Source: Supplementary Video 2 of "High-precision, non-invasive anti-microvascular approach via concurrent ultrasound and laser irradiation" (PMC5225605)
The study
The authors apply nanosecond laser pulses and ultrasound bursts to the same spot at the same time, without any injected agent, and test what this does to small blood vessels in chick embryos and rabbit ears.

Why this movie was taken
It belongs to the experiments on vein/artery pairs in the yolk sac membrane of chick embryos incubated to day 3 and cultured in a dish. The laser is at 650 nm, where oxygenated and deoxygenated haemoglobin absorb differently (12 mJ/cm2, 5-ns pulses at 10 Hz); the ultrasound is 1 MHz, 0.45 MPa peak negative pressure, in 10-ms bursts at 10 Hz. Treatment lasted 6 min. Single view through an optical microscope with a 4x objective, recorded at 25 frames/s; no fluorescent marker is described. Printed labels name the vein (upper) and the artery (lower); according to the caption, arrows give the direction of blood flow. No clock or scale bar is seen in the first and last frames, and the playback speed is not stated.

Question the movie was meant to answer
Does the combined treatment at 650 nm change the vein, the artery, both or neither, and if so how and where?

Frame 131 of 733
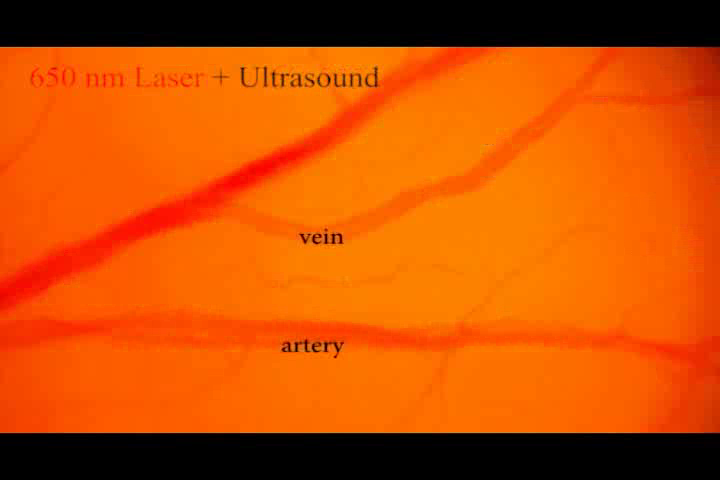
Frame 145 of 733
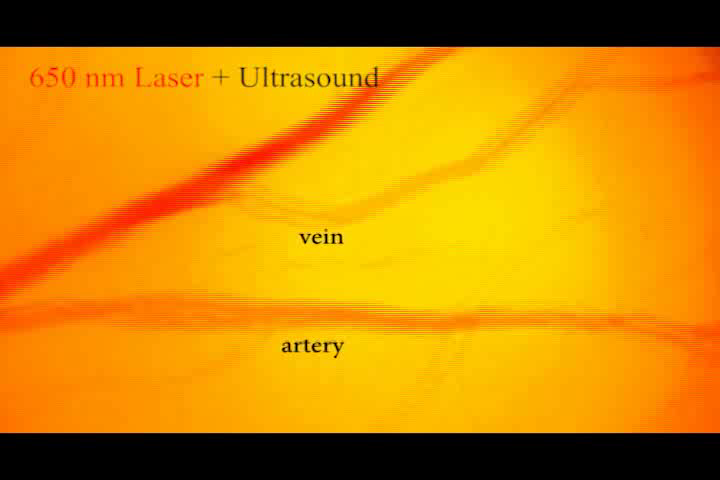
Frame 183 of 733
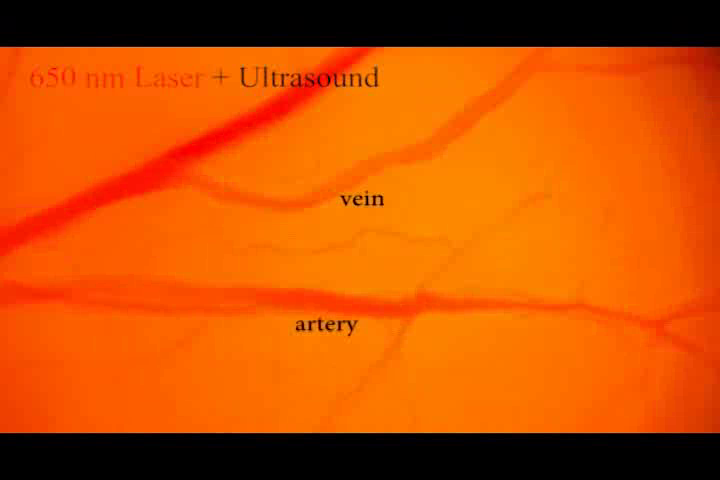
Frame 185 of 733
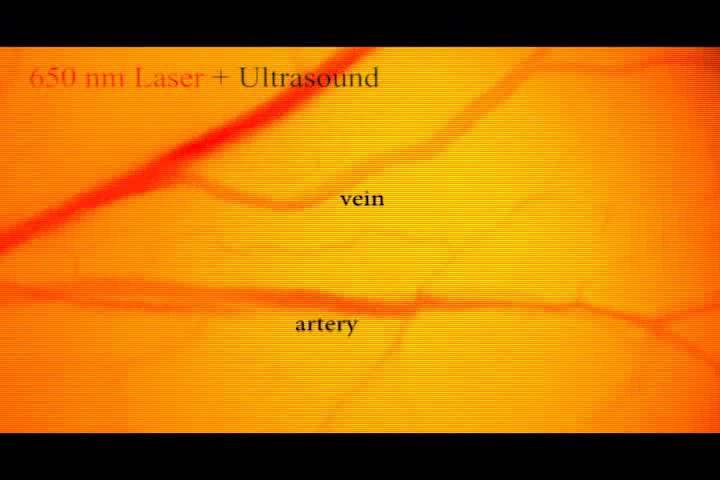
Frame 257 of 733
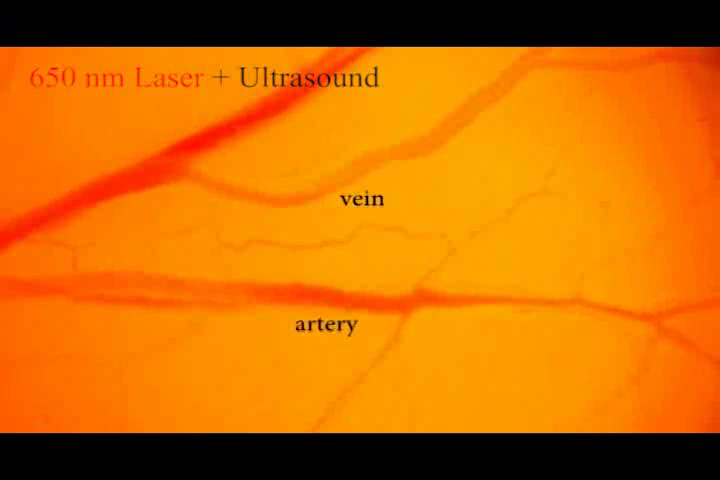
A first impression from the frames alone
The red-cell column thins beyond the branch well before packing and emptying. Seen: from about frame 107 the column beyond the branch narrows to roughly half its starting width by frame 257 and then nearly plateaus. The column before the branch keeps its calibre and grows denser, and the gap opens only after frame 500. Inference: a local rise in resistance or a change in red-cell streaming comes before the occlusion, so a clot need not be the first event. Day-3 yolk sac arteries are expected to have at most sparse mural cells, so active constriction would be surprising. Endothelial swelling, compression and a slim stream in an open lumen are alternatives.

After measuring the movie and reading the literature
Blood stream thins downstream before the artery blocks
In one filmed chick-embryo artery treated with laser plus ultrasound, the red-cell stream beyond a side branch shrinks to about half its width long before a gap opens; whether the vessel itself narrows or just carries fewer red cells cannot be told from this film.

What is missing comes first. No plasma or wall label, no laser-only or ultrasound-only movie and no second 650-nm artery is available. The cause of the thinning is therefore untested, and everything below describes one artery.

In that artery blood flows left to right (Fig. 3d). Late in treatment a dense plug fills the treated segment and the vessel beyond it empties. Well before that, the red-cell column beyond the side branch falls from 17.6 to 9.2 px by frames 169-177 and 8.4 px by 241-261, and its integrated absorbance halves. Focus improves during this time and may add to the apparent narrowing, but the neighbouring vein does not narrow (17.7 to 21.4 px). The thinning is real.

Its timing is less clean than first written. Integrated absorbance falls beyond the branch at frame 113, past the next spur at 133, and rises upstream at 159, with a smaller upstream drift already at 125-143. Thinning leads packing by a modest margin, then both proceed together. Frame 87 is a stray image of the already thinned artery, so the file is edited and frame number is a poor clock.

I lean, at about even odds, towards a slim red-cell stream beyond a rising obstruction. Most of the thinned length lies outside the drawn treatment circle. Past the spur the loss is one-sided, and after blockage the pale column widens from about 7.5 to 12 px. Fig. 3e shows a broad pale tube there, by eye.

Several results go against this. Thinning is detected before packing. Just beyond the branch the final column recovers only to 10.2 of 17.6 px. A capillary fringe beside the artery before treatment could explain the residual band. The vein's absorbance also falls, from 5.3 to 1.8 by the end, so circulating red cells or flow may be dropping more widely. And in Video 1 the artery darkens without thinning downstream, so darkening alone is not a clot. Passive narrowing under low pressure, and active constriction, both remain possible.

The paper reports clot or rupture and 'changing size' after 6 min, with before and after images only. Its single-treatment controls (0/10) scored occlusion or rupture, not thinning. The nearest outside result, ultrasound-induced narrowing in day-13 CAM (PMC9232457), makes gradual narrowing itself a known kind. What is left is an undescribed intermediate stage in one vessel.

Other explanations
1. Passive narrowing of the true lumen as downstream pressure falls (about 22%). For: both downstream stretches narrow; incomplete re-widening beyond the branch. Against: one-sided residual band; broad tube at the end. Not excluded at frames 150-500.
2. Active constriction or endothelial swelling first (about 17%). For: thinning is detected before upstream packing; ultrasound narrows day-13 CAM vessels (PMC9232457); PUT authors list vasoconstriction (PMC9384428). Against: most of the thinned length is outside the circled zone; sparse muscle at day 3 is the first reader's premise and was not checked.
3. Focus, exposure or editing as the whole cause (about 5%). For: focus sharpens, file spliced. Against: vein does not narrow; artery integral halves.
4. General fall in circulating red cells or flow alone (about 6%). For: the vein's integral also falls, 5.3 -> 4.1 by 241-261 and 1.8 at the end, against the caption's 'no change' in the vein. Against: upstream absorbance rises, vein width does not fall.
The central absorbance recovering to about 0.4 in a half-width column does not separate these: focus and red-cell concentration both affect it.

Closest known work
Nearest outside the source: PMC9232457 (opened, passages): ultrasound alone (3 MHz) on day-13 chick CAM narrows vessels to about 77% at 3 min, maximum at 8 min, read as vasospasm. Same: gradual narrowing over minutes in a chick membrane. Differs: older CAM vessels, no laser, no occlusion sequence.
PMC5225605 (source, opened): same vessel's end state; clot and unspecified 'changing size', no time course.
PMC10945333 (opened, passages): ultrasound with injected microbubbles in duck CAM; minute-scale constriction and/or dilation with flow changes, and some clots.
PMC10405856 (opened, passages): review proposing vasospasm for transient shutdown; cites the source.
PMC9384428 (opened, passages): PUT and vasoactive agents in vitro; lists coagulation, haemorrhage, vasoconstriction.
PMC12448061 and PMC6110758 (opened by keyword): no matching time course in what was returned.
Left as new: in one artery, red-cell column thinning that reaches beyond the drawn treatment zone and precedes emptying.

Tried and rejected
- Whole-field masked registration was unreliable; hand-read landmarks used.
- First vein control tracked the wrong structure after frame 145; redone with the track drawn on the image.
- Residual band just beyond the branch rejected as a sign of open lumen, because a similar fringe exists before treatment.
- Upstream densification is not specific to clotting: Video 1's artery rises from about 0.39 to 0.7-0.9 in peak absorbance without thinning downstream.
- The texture index after frame 201 was not used; the crop drifts into the artery.
- Fig. 3 widths judged by eye only. The tool budget is spent, so no further test was run for this revision.

